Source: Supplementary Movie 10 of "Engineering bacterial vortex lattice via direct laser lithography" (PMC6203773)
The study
The authors place a dense suspension of swimming Bacillus subtilis (strain 1085) in a thin droplet pierced by 3D-printed microscopic pillars, and study how sparse pillars affect the bacteria's collective motion.

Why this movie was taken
It belongs to the lattice-size scaling experiment (part I) and is Supplementary Movie 8 with an overlay. Grey is the transmitted-light image (10x objective); the small bright dots in regular grids are pillars (about 14 µm wide), spaced 70 µm apart according to the text. Several square arrays of different sizes share one field, from 2 × 2 up to 7 × 7 spaces between pillars; one at the left is cut by the image edge. Areas between arrays have no pillars. Each coloured diamond is one analysis region between four pillars: red means net clockwise rotation of the bacterial flow at that instant, blue counterclockwise, computed from image velocimetry. Played at real-time speed; no clock or scale bar is printed.

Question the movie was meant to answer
How does the rotation direction in each region behave over time, and does this depend on array size or on position in the array?

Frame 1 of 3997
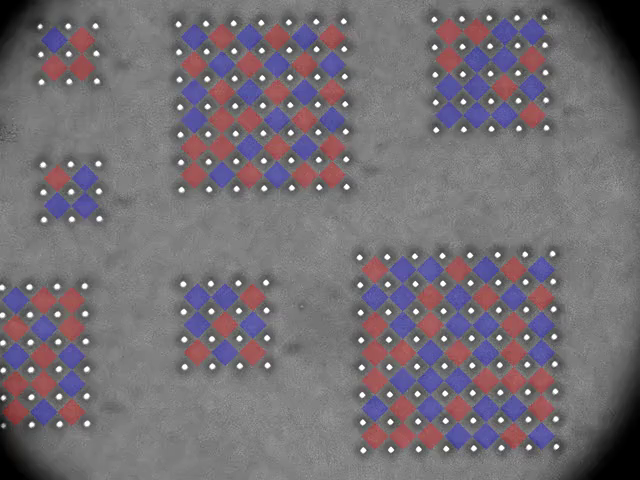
The system is an active fluid: crowded *Bacillus subtilis* rods driven by rotating flagella. In dense suspensions, such cells align through collisions and the flows they generate, forming jets and vortices tens of micrometres across that normally appear and decay within seconds. Pillars 70 µm apart lie near that natural vortex size, so they may hold vortices in place without walls. Neighbours that counter-rotate move fluid the same way along their open boundary, which should favour a clockwise/counterclockwise checkerboard. The experiment asks whether that order lasts, and how it depends on array size and on having free edges next to unstructured turbulence.

At 10x single cells are unresolved, and the mottled grey between arrays is the suspension itself. Rotation is already partly ordered. In the 6 × 6 array all but four regions fit one checkerboard, and the misfits touch or lie near its edge. The 3 × 3 and both 2 × 2 arrays each miss by one region. The 7 × 7 array looks split into patches of opposite checkerboard phase, and the 4 × 4 is more mixed, with same-sense neighbours. The overlay gives only the sign of rotation, so a misfit could be a weak or momentarily reversing vortex; one instant cannot show persistence.

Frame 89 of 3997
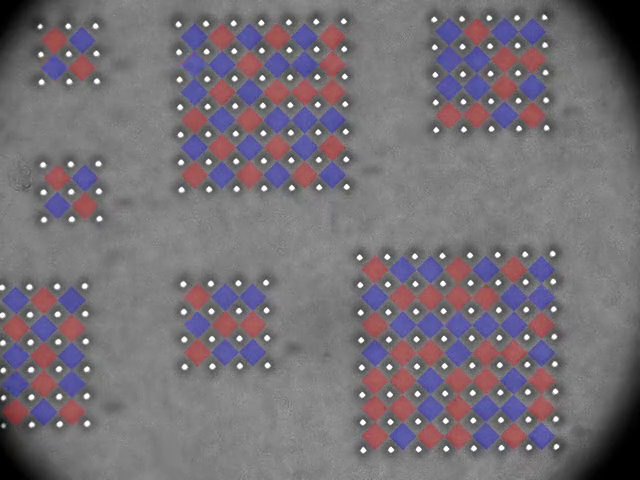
The pillars bias the swirls' sense of rotation without locking it: single vortices reverse, yet much of the checkerboard outlasts them. At real-time playback this interval is probably a few seconds. The 6 × 6 array keeps its original phase in 31 of 36 regions, but the misfits have moved: those at one corner have healed, while most new ones cluster near the opposite corner. Neighbours probably push a deviant vortex back through their shared flow.

Small arrays switch more readily. One 2 × 2 passed from near one checkerboard, through four same-sense regions, to the opposite checkerboard; the other also briefly lost alternation, then became fully ordered. The 4 × 4 stays mixed.

Bordering open turbulence does not itself destabilize vortices: the outer row of the 7 × 7 facing the 4 × 4 has the same senses as at the start, with one region flipping and returning. The cut array now shows two clean, opposite-phase domains meeting at a line of same-sense neighbours, a fault local coupling may struggle to remove.

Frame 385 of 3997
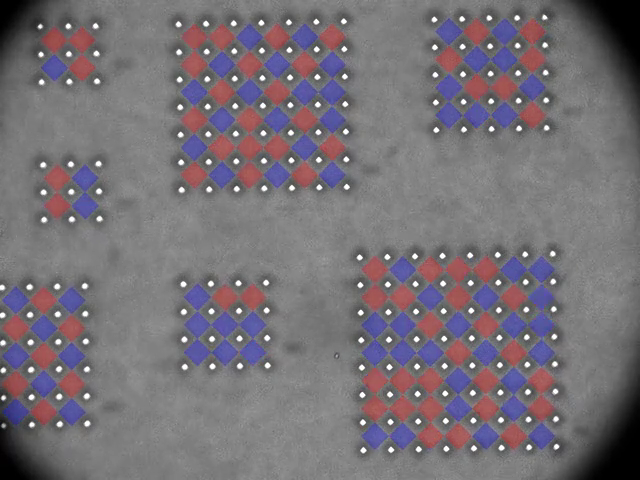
The bacterial vortices are repairing defects in some arrays faster than they accumulate. The cut array's visible part has lost its fault: after a spell of scattered reversals, the rows farthest from the 2 × 2 arrays settled into the other rows' phase, giving a complete checkerboard. This corrects my doubt that local coupling could remove such a boundary. Fluctuations probably loosened the mismatched vortices, then shared flow with neighbours recaptured them.

The 6 × 6 array keeps its original phase, now with 33 of 36 regions matching, although individual vortices flipped and returned. In the 7 × 7, an inner-to-outer block of 20 regions has 19 alternating, but a phase fault and same-sense patches remain around it.

Size alone does not set stability. One 2 × 2 mostly held its phase and now misses by one region, while the one nearer the cut array switched repeatedly. The 3 × 3 has fallen from near order to mostly counterclockwise, and the 4 × 4 remains mixed.

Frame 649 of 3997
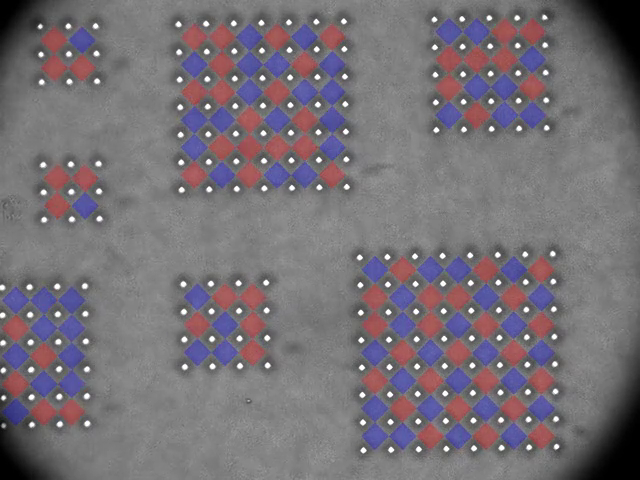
The bacterial vortices can order across a large array, but that order is not permanent. In the 7 × 7 array, 42 of 49 regions now fit one checkerboard, up from 31 for the same phase. The array first passed through scrambled states, so the earlier ordered block did not simply expand. The rows farthest from the 4 × 4 have joined its phase; six of the seven misfits form an opposite-phase corner block, probably stabilized internally by mutual counter-rotation.

The 6 × 6, so far the steadiest full array, has loosened from 33 to 24 matching regions, with eight of 12 misfits on its outer ring. The cut array stayed largely ordered, then lost alternation mainly in the outer column facing the 3 × 3. Outer vortices, with fewer neighbours, may be easier for open turbulence to reverse. My earlier claim that free edges are not destabilizing was too strong: five of seven regions in the 7 × 7's edge row also changed sense.

Small size does not by itself erase memory: the 2 × 2 farther from the cut array stayed within one region of the same checkerboard almost throughout, while the other held one phase and then lost it. The 3 × 3 ordered only briefly, and the 4 × 4 came within three regions of a checkerboard before falling back to a mixed state.

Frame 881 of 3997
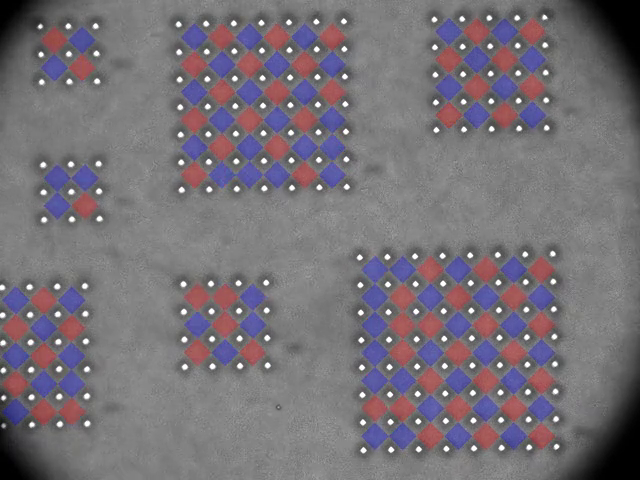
The bacterial vortices have ordered in most arrays at once, and the remaining disorder sits mainly on array edges. The 4 × 4, mixed until now, is a complete checkerboard: the two rows farthest from the 7 × 7 alternated first and the other two joined later, as if each settled row biased the next through shared flow. The 6 × 6 has recovered its original phase, with 34 of 36 regions matching and both misfits on its outer ring.

The 7 × 7 barely changes in total (43 of 49), but its opposite-phase corner block has dissolved, so my suggestion that the block stabilized itself was wrong, at least over seconds. Five of its six misfits now line the column facing the 3 × 3; its other edges are nearly perfect, so open turbulence seems to disturb edges unevenly.

The 3 × 3 twice reversed seven of nine vortices in quick succession, swapping one near-checkerboard for the other and back. Coupling probably makes its vortices turn over together, but too few are linked to hold one phase.

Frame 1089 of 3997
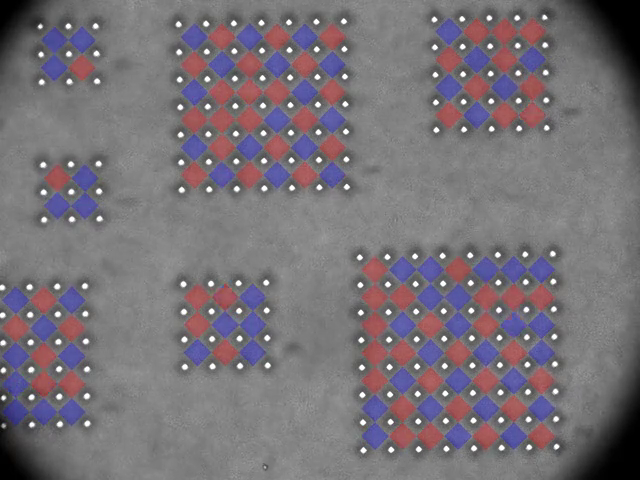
The bacterial vortices keep a remembered pattern in most arrays while local disturbances come and go. The 6 × 6 completed its original checkerboard, with all 36 regions alternating near frame 890 and again at about 918–946. It still matches in 34 of 36, after several vortices reversed and recovered. Its outer ring is now perfect and both misfits are interior, so I linked disorder too closely to edges.

The 7 × 7 has slipped from 43 to 37 matching regions, with eight of 12 misfits in the two rows facing the 4 × 4, an edge that was nearly perfect before. A vortex in the second row reversed first and mostly stayed reversed; the outer row then lost alternation beside it. A deviant vortex drives fluid against its neighbours at their shared boundary, so it may have loosened them, although turbulence outside could contribute. The array's interior below stayed aligned.

The 4 × 4 repeatedly repaired reversals in its row facing the 7 × 7 and now misses by two edge regions. The 3 × 3 changed phase again, and the 2 × 2 nearer the cut array briefly turned entirely clockwise.

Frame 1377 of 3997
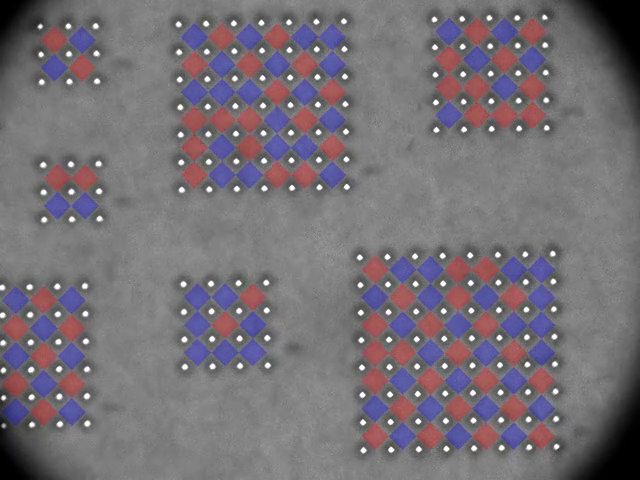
The bacterial vortices are repairing one large array while another loosens, so neither size nor past steadiness protects an array. The 7 × 7 has risen from 37 to 44 of 49 matching regions. Its inner 25 vortices now alternate perfectly, and all five misfits are on the outer ring. The second row facing the 4 × 4 healed after setbacks, but three vortices in the outer row still deviate. My suggestion that an inner deviant loosened that row therefore looks weak as the lasting cause; open turbulence acting where neighbours are missing is likelier.

The 6 × 6 first completed its checkerboard again, several times at about frames 1100–1128. The two rows facing the 3 × 3 then came apart while the rows beyond stayed nearly perfect, so order was lost from one side rather than everywhere at once. It now matches in 27 of 36, with six misfits in those two rows; its remaining rows mostly keep the original phase. The cut array's visible part is a complete checkerboard again.

The 4 × 4 briefly completed its pattern, then lost alternation mainly along the row facing the 7 × 7. One 2 × 2 repeatedly returned to the same phase; the other 2 × 2 and the 3 × 3 kept switching.

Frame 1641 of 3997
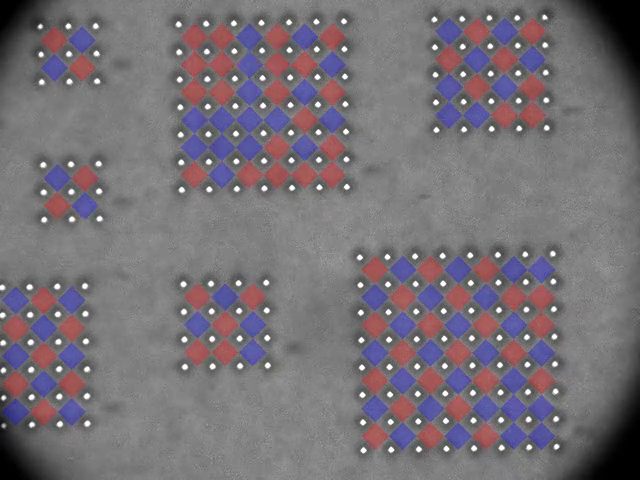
The bacterial vortices have for the first time filled the 7 × 7 with an unbroken checkerboard, all 49 regions alternating near frames 1450 and 1464. Its edge row healed in the middle and stayed nearly healed, and the deviations that return lie mainly at or near the corners, where a vortex has only two neighbours and two sides open to turbulence. Corner vortices deviated in 28% of sampled frames over this interval, mid-edge vortices in about 5% and interior ones in about 1%; 45 of 49 regions match now. The 4 × 4 behaves similarly: its second row from the 7 × 7 settled, and in the outermost row the two middle vortices held while both ends kept flipping; that row completed its pattern, then lost both corners again.

The 6 × 6 shows this cannot be the whole explanation. It partly recovered, then loosened to 26 of 36, with half its misfits interior, so mismatched neighbours can also unsettle one another.

The cut array lost alternation in places but regained the same phase. The 2 × 2 nearer it mostly held one checkerboard, so I overstated its switching; the 3 × 3 still changes phase.

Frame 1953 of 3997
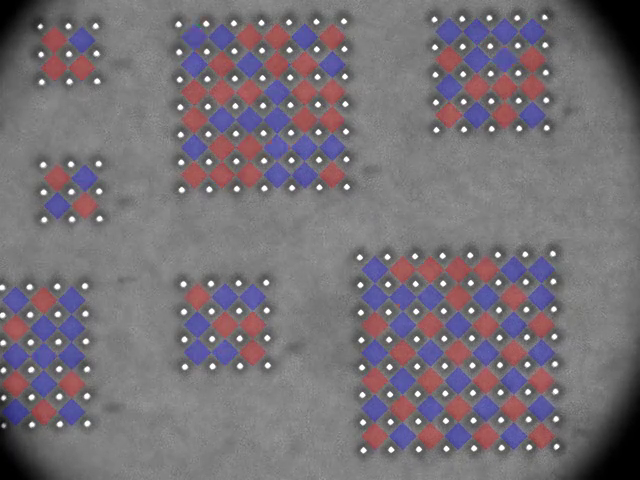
The bacterial vortices can rebuild a checkerboard and lose it again within the same interval. In the 6 × 6, most vortices returned to the original phase, with its central rows nearly all alternating, but the array then collapsed to 18 of 36. That is what chance would give, so as a whole it now shows almost no memory of its phase. Each vortex is steered by its neighbours, so once enough of them deviate, their pushes probably conflict and stop correcting errors.

The 7 × 7 took a different course. Disorder from the edge facing the 4 × 4 reached the third row, then healed almost completely before the outer row broke again. The array ends at 44 of 49, with all five misfits in the outer two rows and the other five rows perfect.

These misfits include mid-edge vortices, so corners are not the only weak points. Over this interval, though, corner vortices of the 7 × 7 deviated about twice as often as mid-edge ones (21% against 9% of sampled frames), so they remain the weakest. The 4 × 4 now alternates perfectly along its row facing the 7 × 7 but has lost order mainly on the opposite side. The 2 × 2 nearer the cut array passed through mixed states into the opposite checkerboard.

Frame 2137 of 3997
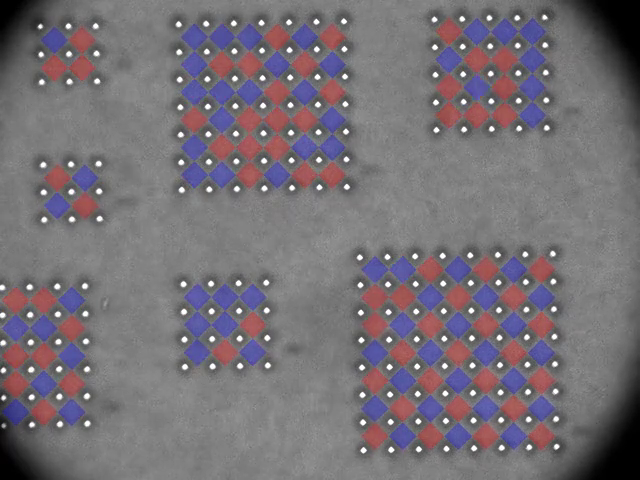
The bacterial vortices can rebuild order even after an array has lost almost all of it. The 6 × 6 has climbed from chance level to 27 of 36 regions fitting one checkerboard. Alternation returned first in the three rows farthest from the 3 × 3. My suggestion that conflicting neighbours stop correcting errors holds only briefly: a few alternating vortices probably seeded regrowth.

The 7 × 7 quickly healed its outer two rows, came within one region of complete several times, and now matches in 47 of 49. The only misfits are the corner toward the 3 × 3 and the region below it. The corner mostly stayed deviant after the mid-edge had healed, and brief corrections did not last, so corners do look slower to repair. These two counter-rotate, which may help both persist.

The 4 × 4 kept its row facing the 7 × 7 alternating for a while; the second row joined, then both broke up and the array fell to chance level. Both 2 × 2 arrays and the 3 × 3 changed phase, one 2 × 2 passing through all-counterclockwise rotation.

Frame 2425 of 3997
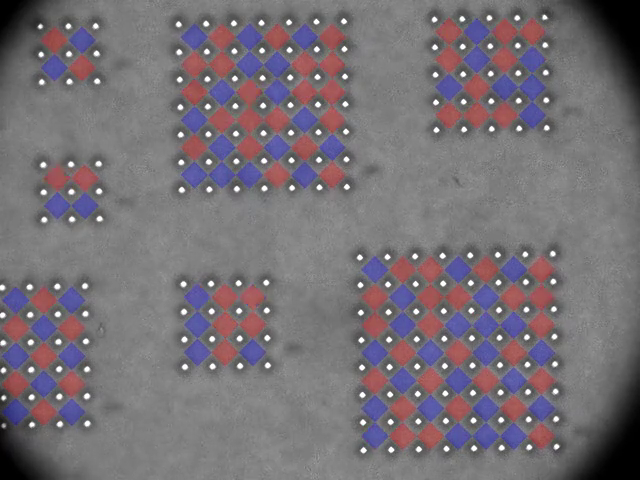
The bacterial vortices in the 6 × 6 array have turned over as a domain rather than simply losing order. After a scattered first attempt that was partly undone, the rows facing the 3 × 3 settled into the opposite checkerboard, and the next rows inward followed. Now 21 of 24 vortices in those four rows share that phase, while the two remaining rows mostly keep the old one. Same-sense neighbours line the fault, where shared flow is probably frustrated.

The 7 × 7 became complete near frame 2297, then slipped late to 39 of 49. Seven of its ten misfits lie on the outer ring, and its fourth to sixth rows remain perfect. Its corner toward the 3 × 3 and the vortex below stayed deviant together for over 100 frames, then corrected within about 20 frames of each other, and both deviate again now. That fits a pair helping each other through mutual counter-rotation, though the corner also reversed alone.

The 3 × 3 briefly completed its pattern: mid-edge vortices turned clockwise between counterclockwise corners and centre. One mid-edge vortex reversed, then the centre and a corner. The 4 × 4 climbed from chance back toward its earlier phase. The cut array's visible part is again complete. The 2 × 2 farther from it reversed its whole checkerboard; the other held one phase, then lost it.

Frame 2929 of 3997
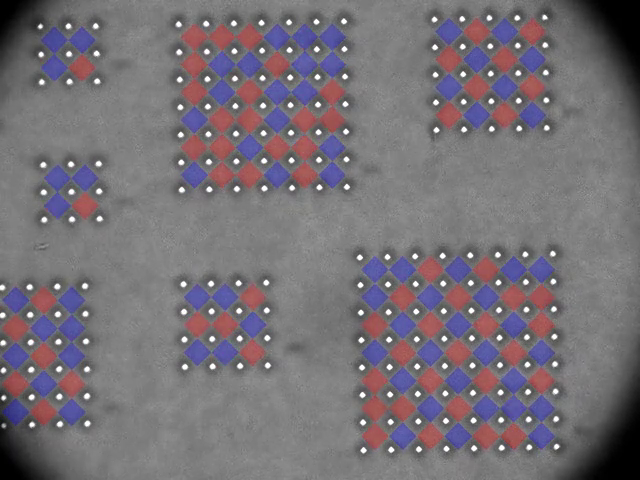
The bacterial vortices in the 6 × 6 carried the opposite checkerboard through most of the array, then let it fragment. The turned-over domain spread beyond its first rows until 28 of 36 regions fit the opposite phase near frame 2612. Over the next couple of hundred frames the four columns nearest the 2 × 2 arrays held it best, while the farthest column mostly kept the original phase. The array now fits the original in only 17 of 36, so neither phase won outright, perhaps because the fault between them stayed frustrated.

The 4 × 4, after scattered reversals, rebuilt a complete checkerboard that is still intact, so array size does not decide which lattice stays ordered. Its second row from the 7 × 7 alternated early, and its other rows followed.

The 7 × 7 was disturbed, became nearly complete, then slipped to 42 of 49. All seven misfits are at or beside corners, reviving the case for corners as weak points.

In the 3 × 3, the centre switched to match all four of its neighbours, then reversed again to oppose three. Four neighbours evidently bias a vortex without dictating its sense. The cut array returned to its old phase with one misfit. The 2 × 2 nearer it stayed near one checkerboard for most of the interval, with lapses; the other drifted through mixed states.

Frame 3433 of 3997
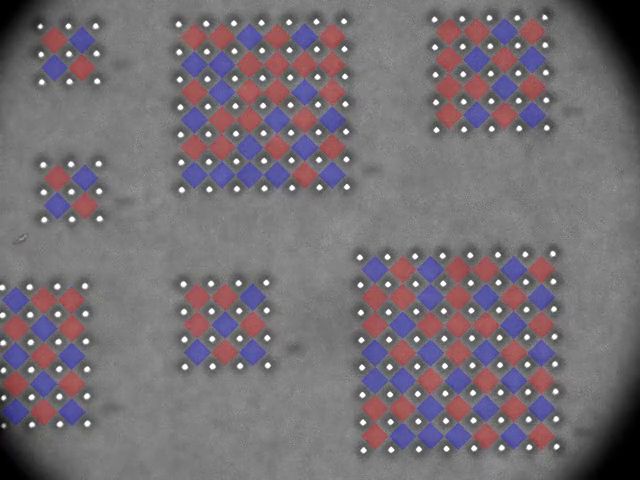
The bacterial vortices in the 6 × 6 nearly completed the opposite checkerboard and then gave it back. Near frame 2969, 31 of 36 regions fit that phase, and after a lapse 29 fit it again near frame 3207. A large array can therefore reverse almost as a whole. Around frames 3320–3400 it was split, with the columns nearest the 2 × 2 arrays mostly in the opposite phase and the two farthest nearly all in the original. The fault then moved toward the 2 × 2 arrays, and the array is back to 24 of 36 in its original phase. The outer column facing the 2 × 2 arrays still alternates perfectly in the opposite phase, supplying six of 12 misfits; it is probably the remnant of the retreating domain, held by counter-rotation along the edge.

The 7 × 7 was disturbed on the side facing the 3 × 3, where misfits reached the third column before mostly healing. It ends at 40 of 49, with 24 of its inner 25 vortices matching. Several outer misfits are mid-edge, so corners alone are not the weak points. Four in the row facing the 4 × 4 alternate out of phase with the interior.

The 4 × 4 and cut array largely keep their phases, and both 2 × 2 arrays end near one checkerboard after lapses. The 3 × 3 kept switching. A momentary overlay fade in all arrays does not mean that rotation stopped.

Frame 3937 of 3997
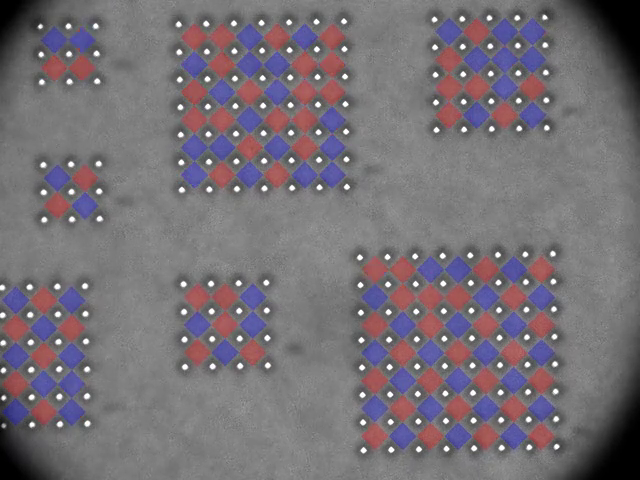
The bacterial vortices in the 6 × 6 nearly restored their original checkerboard and then lost it within about 90 frames. After scrambled states with runs of same-sense neighbours, 31 of 36 regions matched the original phase near frame 3851; now only 13 do. The other 23 fit the opposite checkerboard, including 10 of 12 in the two rows facing the 3 × 3, while the farthest row mostly keeps the old phase. The outer column facing the 2 × 2 arrays often held the opposite phase early on, but it had returned to the original before this shift, which spread among inner vortices first, so it probably did not seed it.

The 7 × 7 healed completely, with all 49 regions alternating near frames 3746 and 3795. Between and after those moments its corner toward the 3 × 3 kept deviating. That corner then corrected as three vortices nearby reversed, leaving 46 of 49 matching and its other five rows perfect.

The 4 × 4 completed its pattern, broke up and regained the same phase, with three misfits. The 3 × 3 changed phase piecemeal through mixed states, so its vortices need not turn over together, as I suggested. The 2 × 2 nearer the cut array reversed its checkerboard; the other also reversed, then lost alternation.

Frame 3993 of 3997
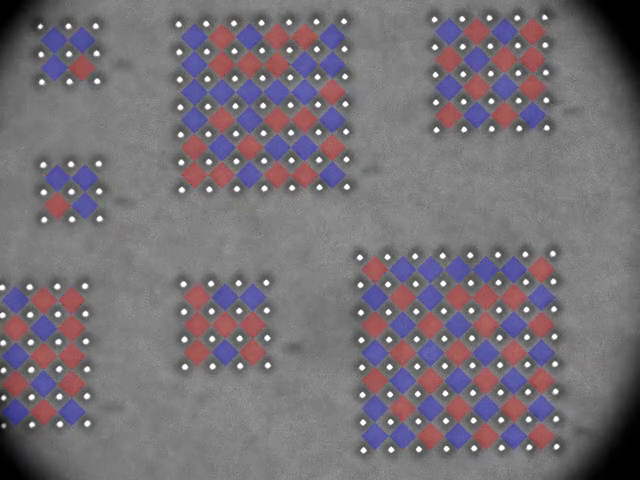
The bacterial vortices end the movie as they have behaved throughout: neighbours impose a checkerboard that open turbulence and internal faults keep breaking. The 6 × 6 array is at chance for its original phase (17 of 36), but order survives inside it. In the three rows nearest the 3 × 3, the four columns nearest the 2 × 2 arrays fit the opposite phase in 11 of 12 regions, and the other two columns fit the original in all six. Same-sense pairs mark the fault between them, where flows probably oppose each other.

The 7 × 7 nearly completed its pattern, then its row facing the 4 × 4 broke again. It ends at 45 of 49, with three misfits on the outer ring. The corner toward the 3 × 3 deviated and recovered, so its earlier correction was temporary.

The 4 × 4 completed its checkerboard for a moment near frame 3984. One edge vortex that had been deviating then reversed again, and it now turns the same way as all three of its neighbours, so their shared flow biases it without holding it. The cut array's two misfits lie in its outer column; the 2 × 2 and 3 × 3 arrays remain changeable. Array size alone does not predict memory here, since the 6 × 6 has lost its phase while the 4 × 4 and 7 × 7 keep theirs.

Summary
The crowded *B. subtilis* swim with rotating flagella, and their collisions and shared flows produce swirls. Sparse pillars probably trap one swirl per gap, and neighbours tend to counter-rotate because fluid then moves the same way along their open boundary. This builds checkerboards that noise, faults and outside turbulence keep breaking. Frame numbers are the only clock; the open flow moves about 1.7 µm per frame, so if it runs near the 50 µm/s given for unconfined bacterial turbulence (PMC11929451), the movie lasts roughly two minutes.

At frame 1 the 6 × 6 array was nearly ordered and the 7 × 7 patchy. By 385 the cut array had repaired a fault line. By 649 the 7 × 7 matched one checkerboard in 42 of 49 regions; it then never fell below 36 and was complete near 1450, 2297 and 3746. By 881 the 4 × 4 had completed its pattern. The 6 × 6 was complete at times between 890 and 1128, weakened, and from about 2320 to 3250 spent most of the time nearer the opposite checkerboard (31 of 36 near 2969). It regained 31 of 36 in the original near 3851 and ended at chance.

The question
Single vortices reverse often, but an array's checkerboard can outlast them: the 7 × 7, 4 × 4 and cut arrays come back to one phase. Size alone does not decide. The 3 × 3 switched repeatedly, yet one 2 × 2 stayed within one region of the same checkerboard in 92% of sampled frames from 60 to 1900. The 6 × 6 here lost its phase, while a 6 × 6 in the companion Supplementary Movie 9 kept one throughout (at least 23 of 36). Position matters in the well-ordered arrays: misfits to the prevailing checkerboard occupy 9% of interior, 19% of edge and 31% of corner regions in the 7 × 7, and 3%, 9% and 17% in the companion 6 × 6. The 6 × 6 here shows almost no such gradient (27%, 29%, 31%) and failed internally. With so few arrays per size, and signs of rotation without strength, scaling with size cannot be established here.

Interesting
1. The 7 × 7, 4 × 4 and visible cut array repeatedly return to the same phase after disturbance; the 4 × 4 did so even after falling to 5 of 16 near 2150. Surviving neighbours may store it, or small pillar irregularities may favour it. The recurrence is clear; the cause is open. Test: stop swimming by removing oxygen, restart many times, and see whether the chosen phase is random.

2. The 6 × 6 passes between both checkerboards through domains separated by same-sense faults (2425, 3320–3400, 3993), and neither phase is final. The columns nearest the 2 × 2 arrays carry much of the opposite phase after 2600. Conflicting flows at faults may weaken vortices and let noise act. I am confident of the domains, unsure of the mechanism. Test: measure vortex strength beside faults, and compare many 6 × 6 arrays to exclude a local defect.

3. Edges fail unevenly: in the 7 × 7 the corner toward the 3 × 3 is the worst site, while the interior is the most stable. Passing turbulent jets may reverse vortices that lack neighbours. This is plausible but untested. Test: correlate outside flow with later edge reversals, or shield one edge with a wall.

